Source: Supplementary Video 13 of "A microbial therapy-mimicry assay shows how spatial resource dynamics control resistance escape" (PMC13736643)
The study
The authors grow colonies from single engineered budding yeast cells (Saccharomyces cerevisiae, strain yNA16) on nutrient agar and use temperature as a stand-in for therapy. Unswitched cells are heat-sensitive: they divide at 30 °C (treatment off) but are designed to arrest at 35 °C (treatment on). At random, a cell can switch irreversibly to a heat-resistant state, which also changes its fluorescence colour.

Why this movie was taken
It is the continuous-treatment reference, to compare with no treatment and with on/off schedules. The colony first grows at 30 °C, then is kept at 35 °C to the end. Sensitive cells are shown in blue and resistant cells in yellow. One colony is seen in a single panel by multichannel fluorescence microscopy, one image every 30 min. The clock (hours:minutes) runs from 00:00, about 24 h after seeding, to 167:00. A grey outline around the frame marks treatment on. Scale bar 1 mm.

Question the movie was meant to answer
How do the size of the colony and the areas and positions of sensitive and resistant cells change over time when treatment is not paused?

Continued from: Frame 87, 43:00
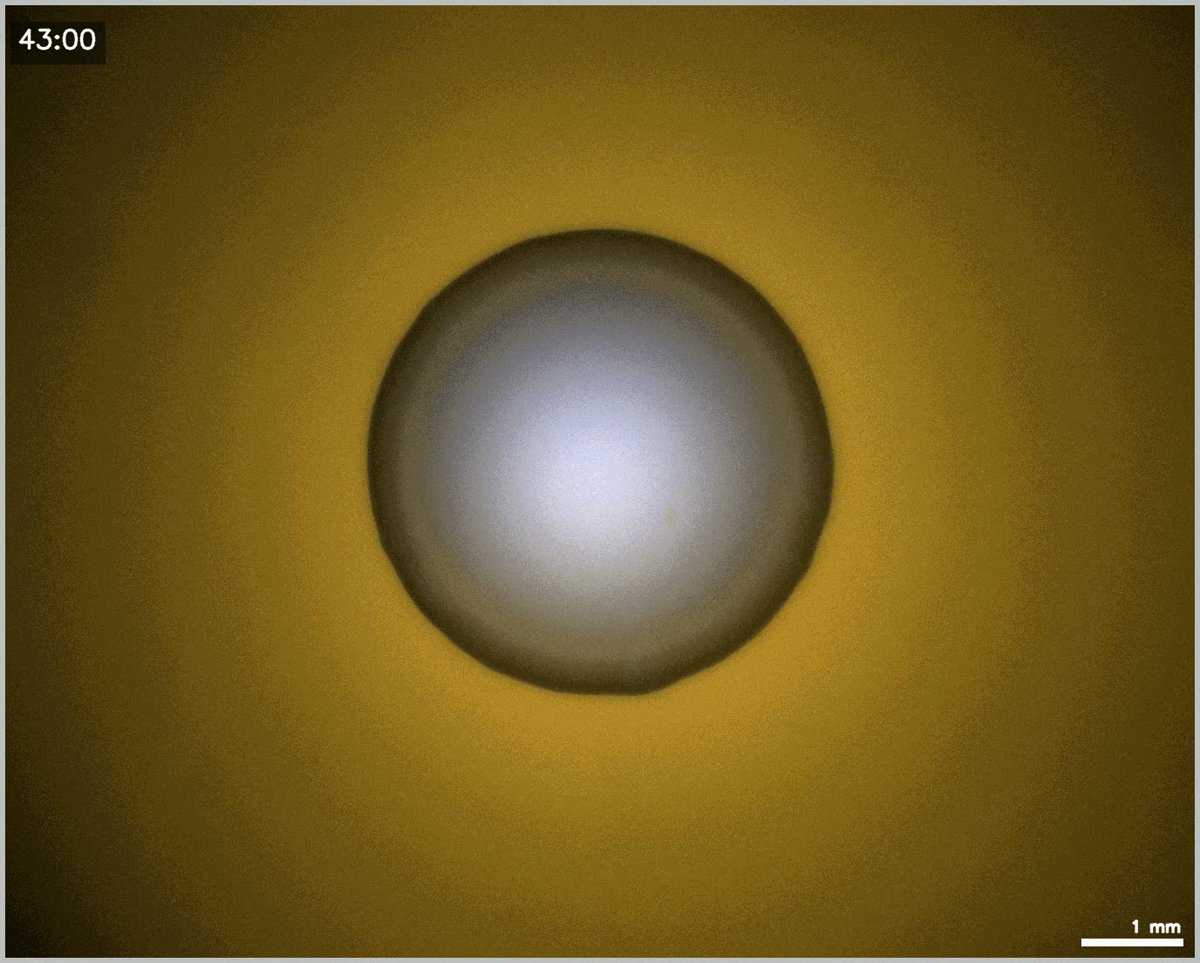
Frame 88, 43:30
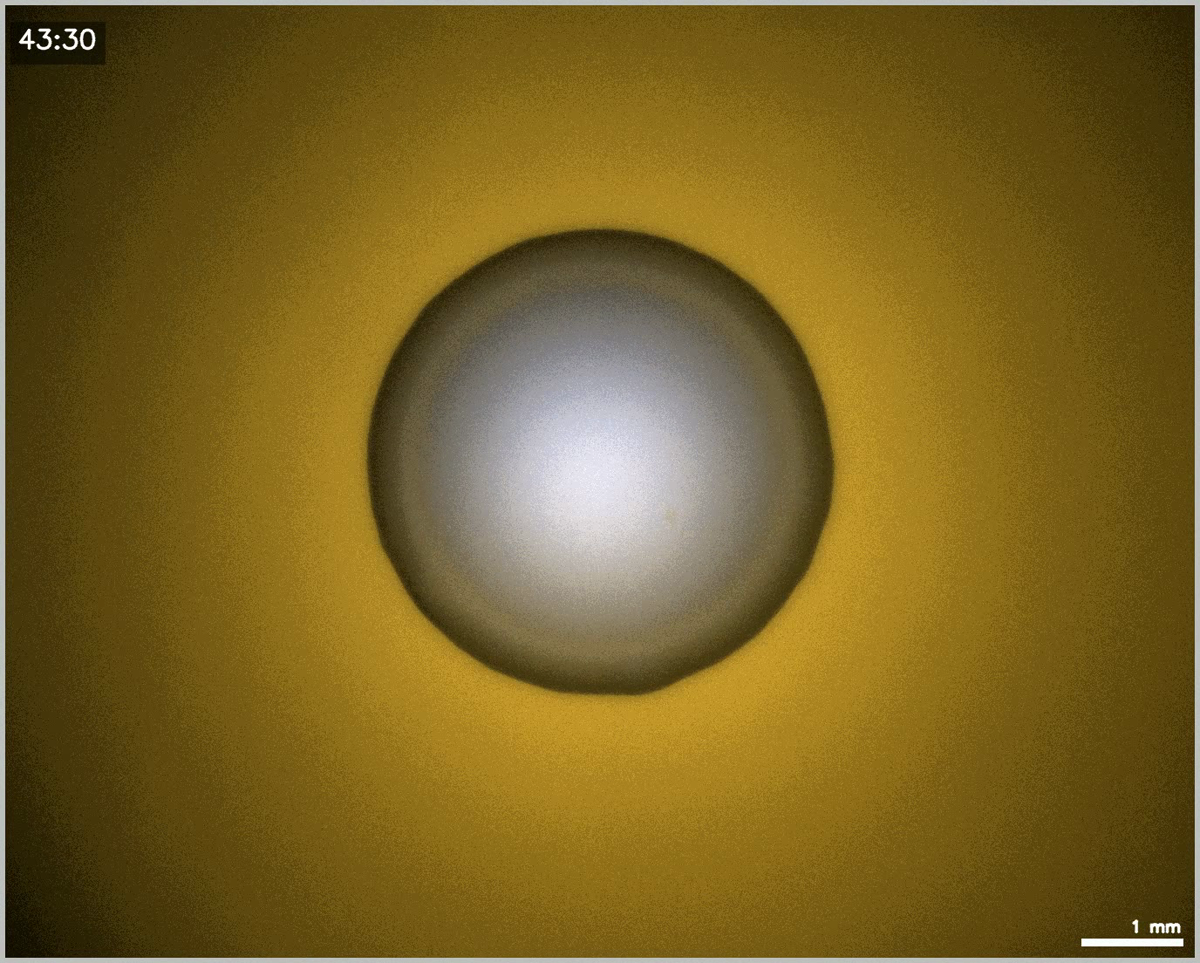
The heat-sensitive cells did not visibly change over this half hour. The colony remains about 4.5 mm across and the flats and shoulders of its rim keep their places, so no edge lineage, sensitive or resistant, gained measurable ground. The study's untreated colony gains only about 0.05 mm in diameter in half an hour, so this interval adds to the evidence for arrest mainly by continuing many hours of stasis.

The resistant-cell channel brightens a little over the cell-free agar and the colony together, so the paler centre reflects background or display scaling rather than switching. Both the agar and the colony itself now glow smoothly in this channel, the centre more than the agar, so any resistant cells must be too few, too dim or too deeply buried to stand out. The small interior spot keeps its size and faint tint, and its identity remains unresolved. If it is a clone, half an hour is too short to show whether it is dividing.

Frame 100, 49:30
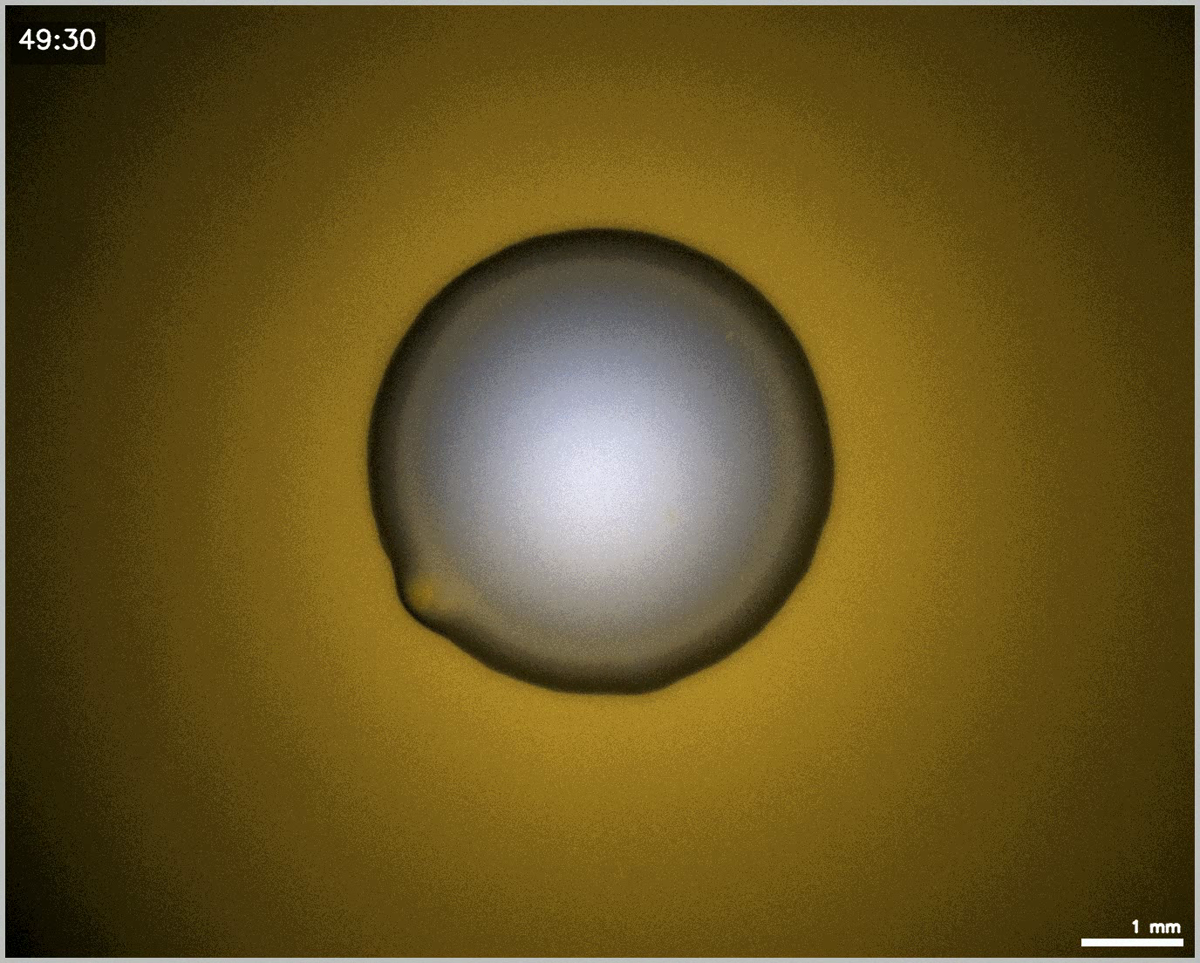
The colony has its first convincing heat-resistant clone, and it is growing out through the held rim. On one side of the margin, a small patch gains resistant-cell signal, becoming clear by about 45:30 to 46:30, and the edge beside it lifts at the same time. It swells at about 0.02 mm per hour into a lobe about 0.5 mm wide, which by 49:30 projects roughly 0.12 mm. The patch brightens while the agar background dims slightly, so display scaling cannot explain it, and local bulging shows real growth.

The sensitive cells elsewhere stay arrested at about 4.5 mm. The clone's founder probably switched earlier, before or during heat, and needed many divisions to become visible. Its edge position likely matters: fresh nutrients and open agar lie ahead, and the signal trailing inward may mark its descendants or a thickened ridge.

Two much fainter pinpoints also rise above background just inside the opposite margin by 49:30, possibly further clones, without moving the rim. The unresolved interior spot has not expanded. If it is resistant, enclosure and scarce nutrients may be limiting it.

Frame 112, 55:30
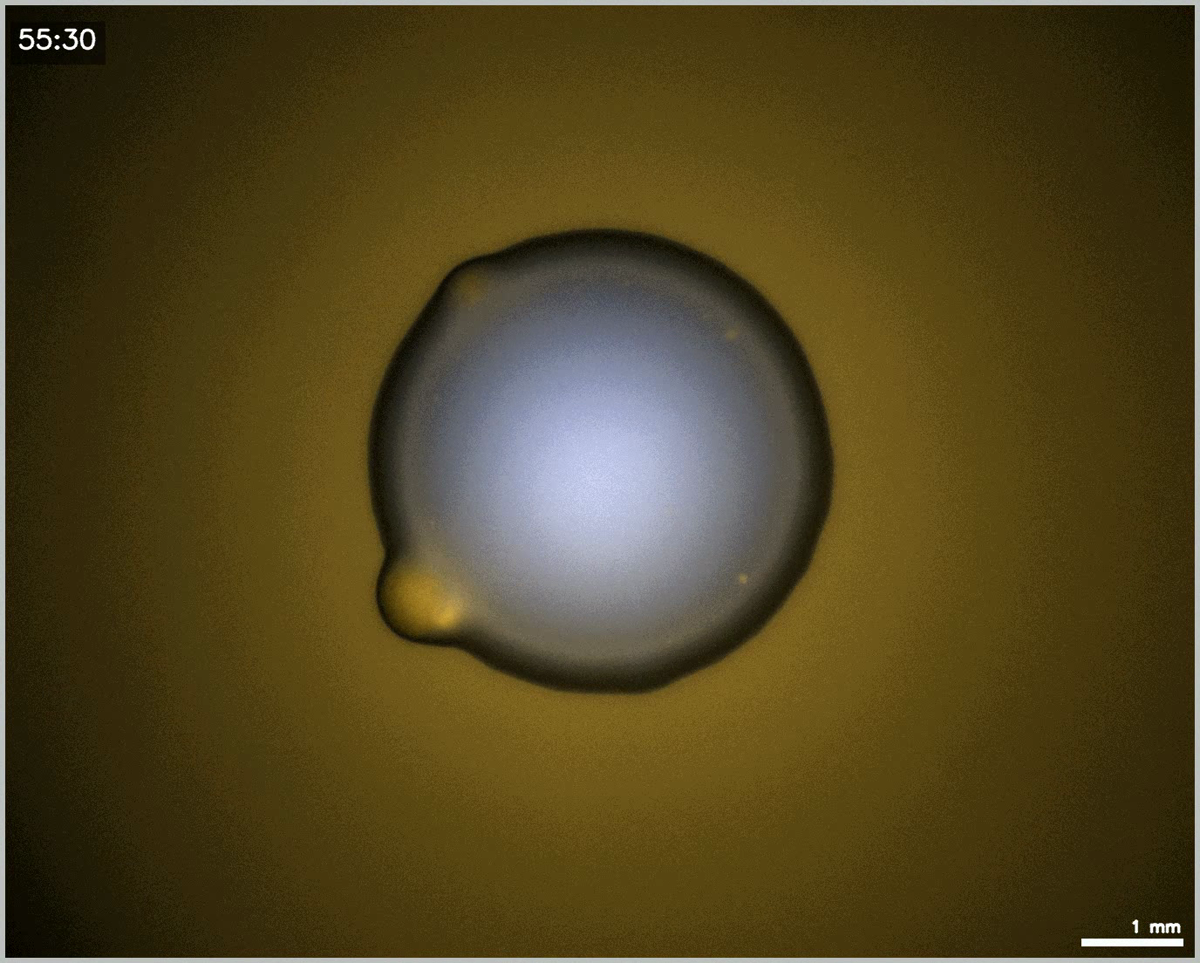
Heat-resistant cells are now escaping the arrested colony at more than one place. The first clone has grown from a small bulge into a rounded lobe about 0.9 mm across, projecting about 0.35 mm. Its tip advances roughly 0.04 mm per hour, twice its pace when it first lifted the rim, so it is still gathering speed, probably as more of its cells reach fresh agar. Its resistant-cell signal stays strong even as the agar background falls after about 52:30, confirming real clonal expansion.

A second stretch of rim, about a quarter of the way around, begins to bulge at about 52:00 and shows faint resistant-cell signal by 55:30. Being well separated, it probably descends from an independent switch. The two pinpoints just inside the opposite margin brighten severalfold and are probably more confined clones; they have not yet deformed the edge.

The remaining rim stays fixed, so sensitive cells are still held. The earlier interior spot fades because its deficit in sensitive-cell signal fills in, which leaves its identity open.

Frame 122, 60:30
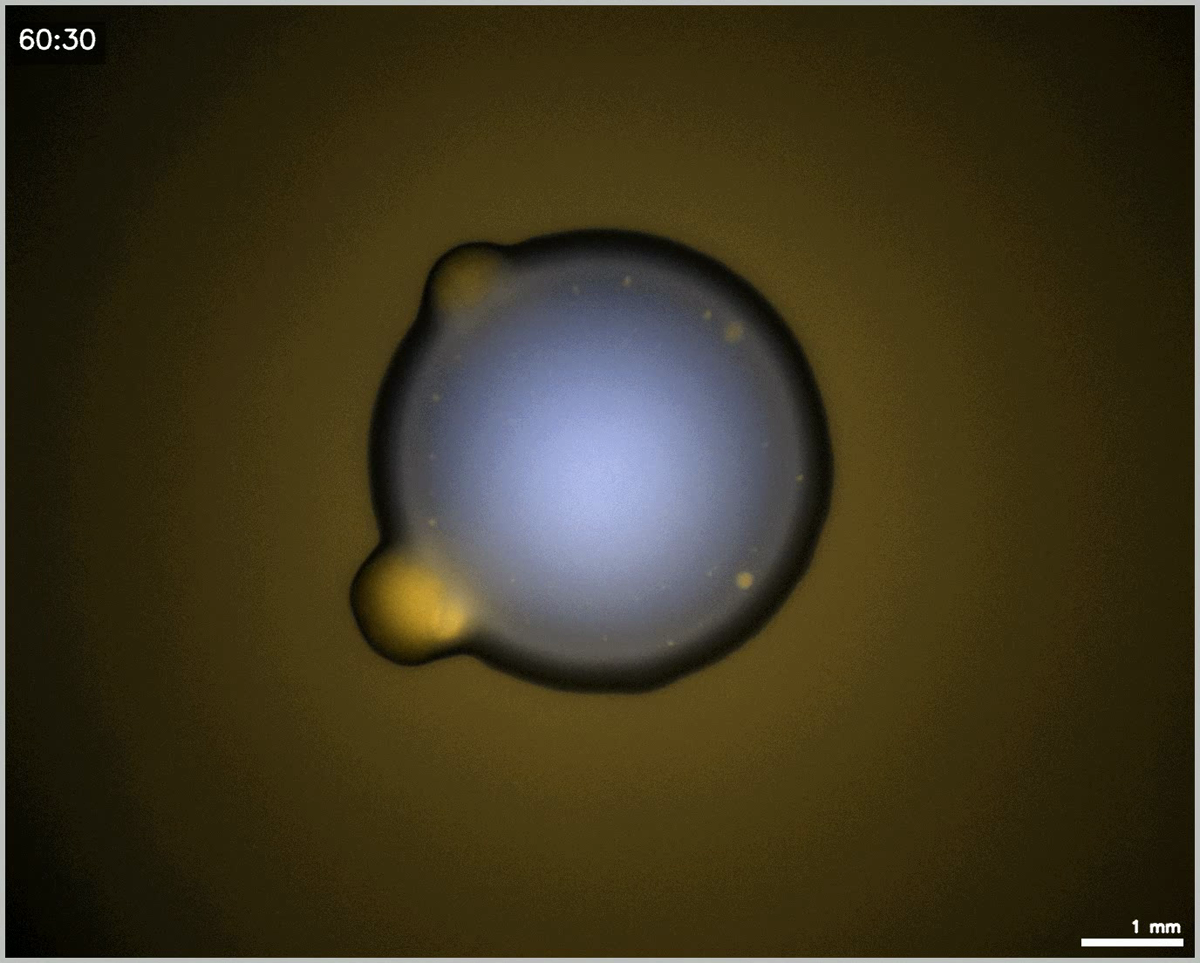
Resistant cells are now appearing at many sites, which suggests that many cells had independently switched before or during the heat. Besides the two lobes, around a dozen small foci of resistant-cell signal emerge in a ring just inside the margin. They hold their places, and the two seen earlier widen to about 0.15 to 0.2 mm, which supports dividing clones. The falling agar background helps reveal the faintest foci but cannot explain this widening.

The first lobe reaches about 1.2 mm across. Its tip advances roughly 0.05 mm per hour, matching the rim of the study's untreated colony at the same clock time, also about 0.05. Heat therefore barely slows these cells once they reach open agar. The second bulge has become a clear lobe about 0.7 mm wide.

The sensitive rim remains fixed. Enclosed clones probably grow slowly because food is scarcer and arrested neighbours surround them. The ring may reflect better-fed outer cells, although bright sensitive-cell signal could hide central clones.

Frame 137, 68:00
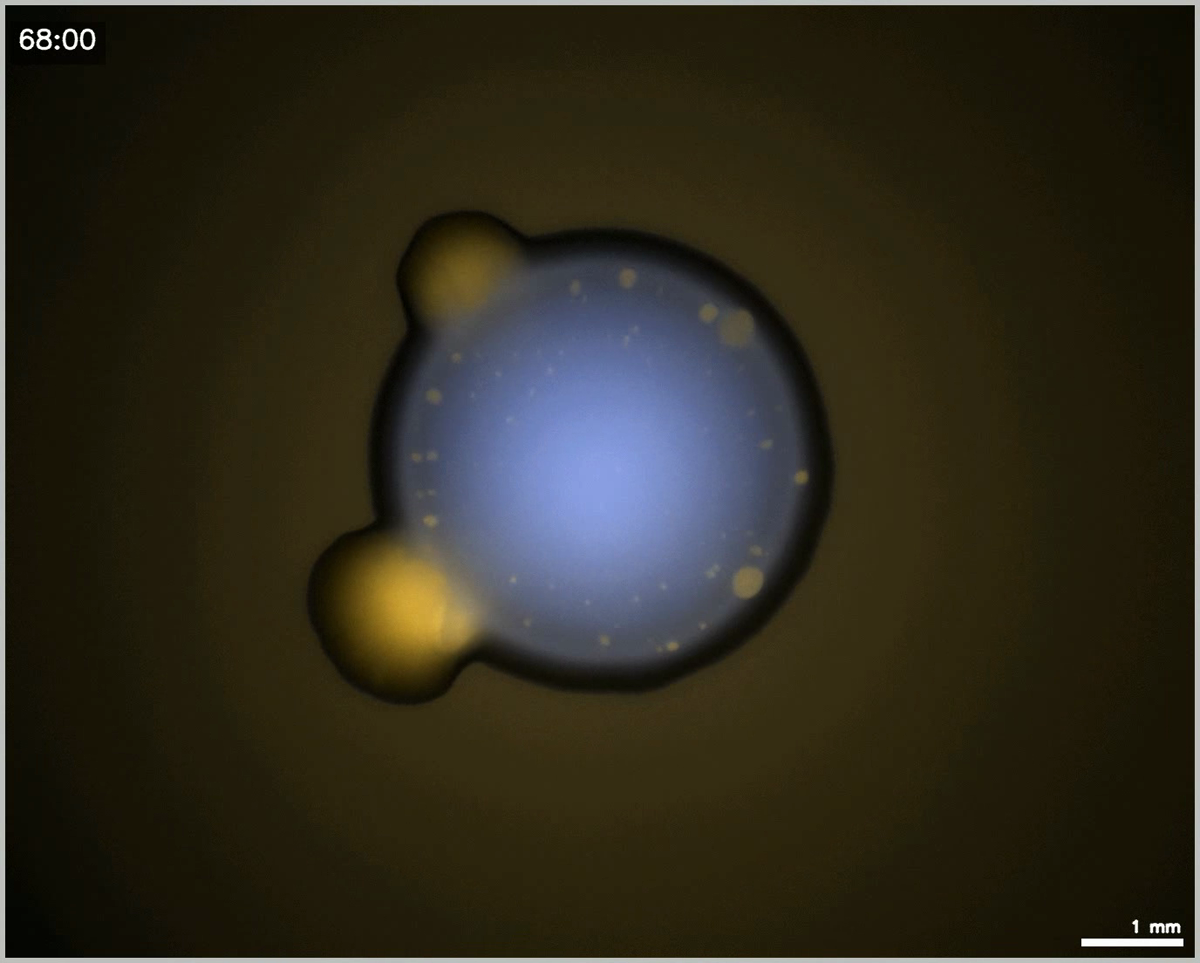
Resistant clones are now being sorted by position: those that reached open agar expand far faster than those enclosed by arrested cells. The first lobe widens to about 1.7 mm and its tip keeps advancing at about 0.05 mm per hour. The second reaches about 1.2 mm across and has sped up to almost the same pace, just under 0.05.

The two largest enclosed clones widen from about 0.15 to 0.2 mm to about 0.3 to 0.35 mm, so each boundary advances only about 0.01 mm per hour, and neither deforms the rim. Limited food and the bulk of surrounding sensitive cells probably both slow them.

Foci now number several dozen and extend further inward. They hold their places, so they are probably separate switched lineages becoming detectable, helped by the falling background; some cells may also have switched after arrest. The very centre remains sparse, perhaps because cells there are starved or their signal is masked. The sensitive rim stays fixed.

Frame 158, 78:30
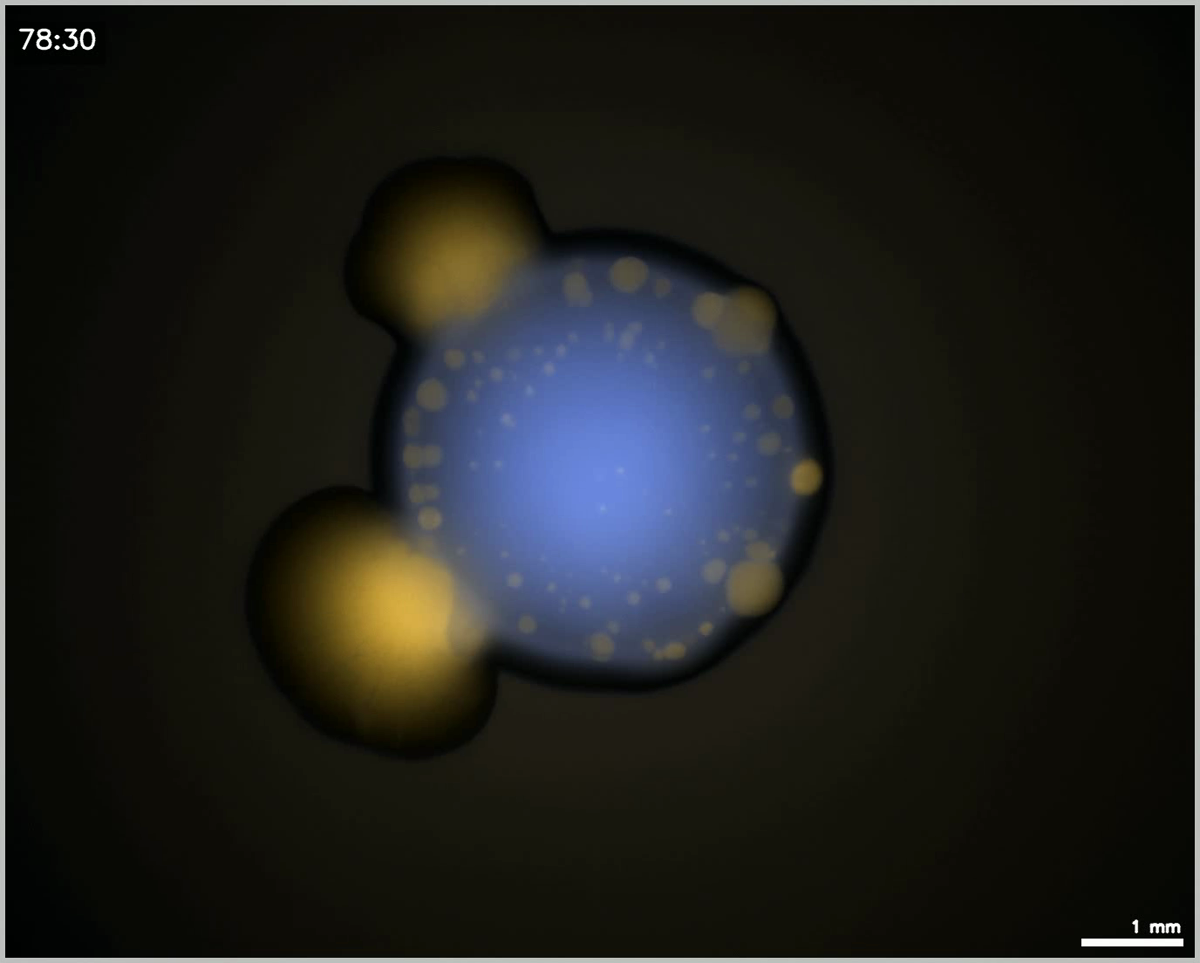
Resistant clones begin breaking out at further points on the rim, while the two early escapees keep their lead. On the side opposite the lobes, the largest enclosed clone, now about 0.6 mm across, starts to bulge the margin outward from about 76:00, and its counterpart further along that side, about 0.55 mm wide, slightly lifts the edge. Their boundaries still creep at about 0.01 mm per hour, so they probably reached open agar because they began near it.

The first lobe widens from about 1.7 to 2.6 mm and the second from about 1.2 to 2.0 mm. Their fronts now advance at the same 0.055 mm per hour; the second has caught up in pace, so its smaller size reflects its later start.

Foci become more numerous and show a size gradient: those near the rim enlarge and some neighbours begin to touch, while the few now visible near the centre stay pinpoints. One of the inner pinpoints lies within about 0.05 mm of the earlier unresolved spot, so that spot may after all have marked a buried clone, though chance overlap is possible. Interior cells therefore do switch, but probably divide little for lack of food, or switched later. Uninvaded sensitive rim remains fixed.

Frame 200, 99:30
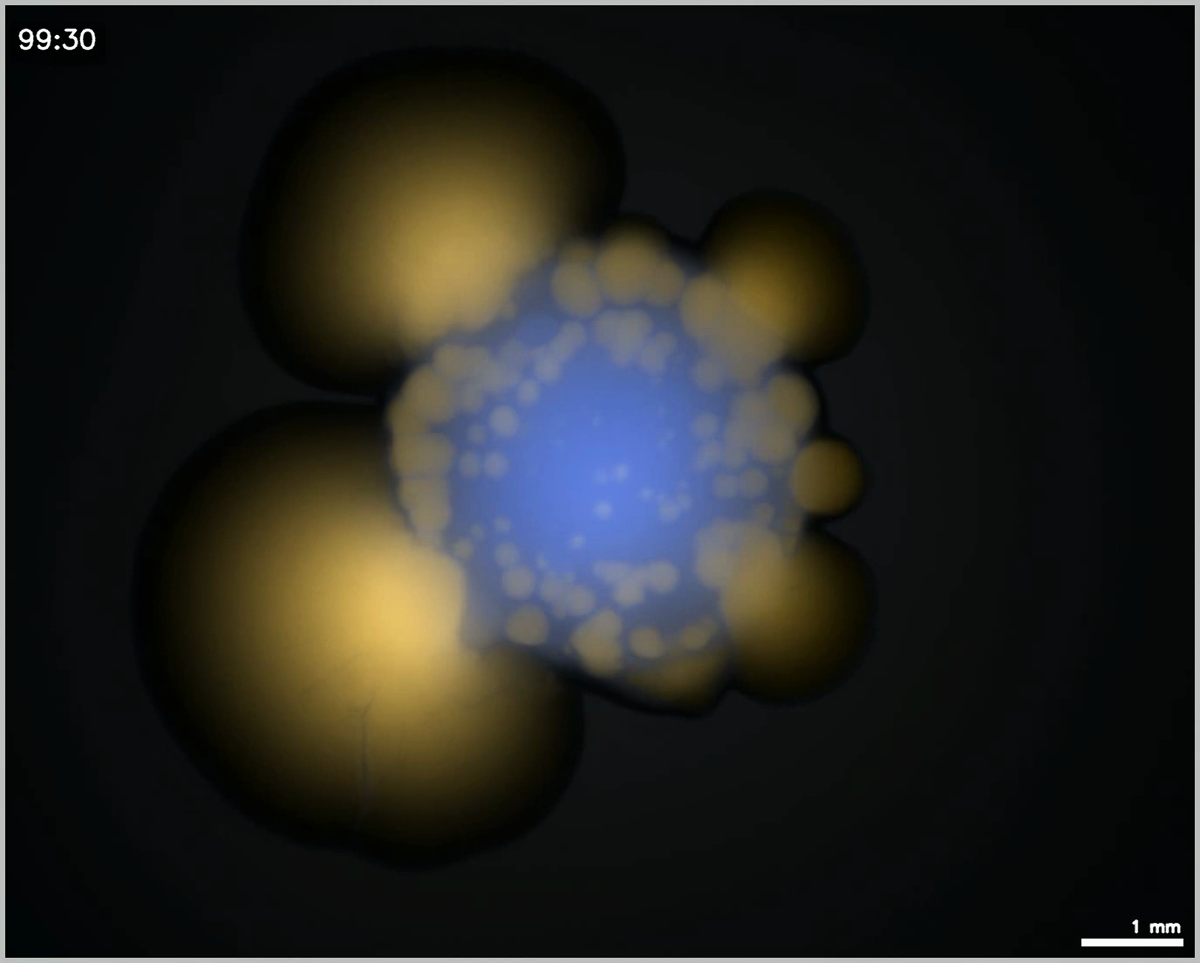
Resistant cells now cover more ground than the arrested colony that produced them, because clones that start enclosed speed up once they reach open agar. New growth outside the original 16 mm² rim equalled it by about 92:00 and is now about 23 mm². The two clones that had begun lifting the opposite margin clear it and grow into lobes about 1.6 to 1.7 mm wide. Their fronts rise from about 0.01 to about 0.05 mm per hour after 85:00, the same pace as the early lobes. A smaller clone between them breaks out later and manages only about 0.02, and others bulge the margin elsewhere. The same clones changing pace suggests that position, through food and space, limits them more than inherited fitness.

The two early lobes reach about 4.5 and 3.8 mm across, each front advancing about 0.055 mm per hour. Their facing edges flatten as they nearly meet, probably because they deplete the agar between them. A furrow and matching notch in the first suggest two merged clones or a buckled mass.

Inside, near-rim clones enlarge and coalesce, confining the strongest sensitive-cell signal to the centre, where foci enlarge but stay small. Sensitive cells probably remain beneath or between the clones; overgrowth need not mean death.

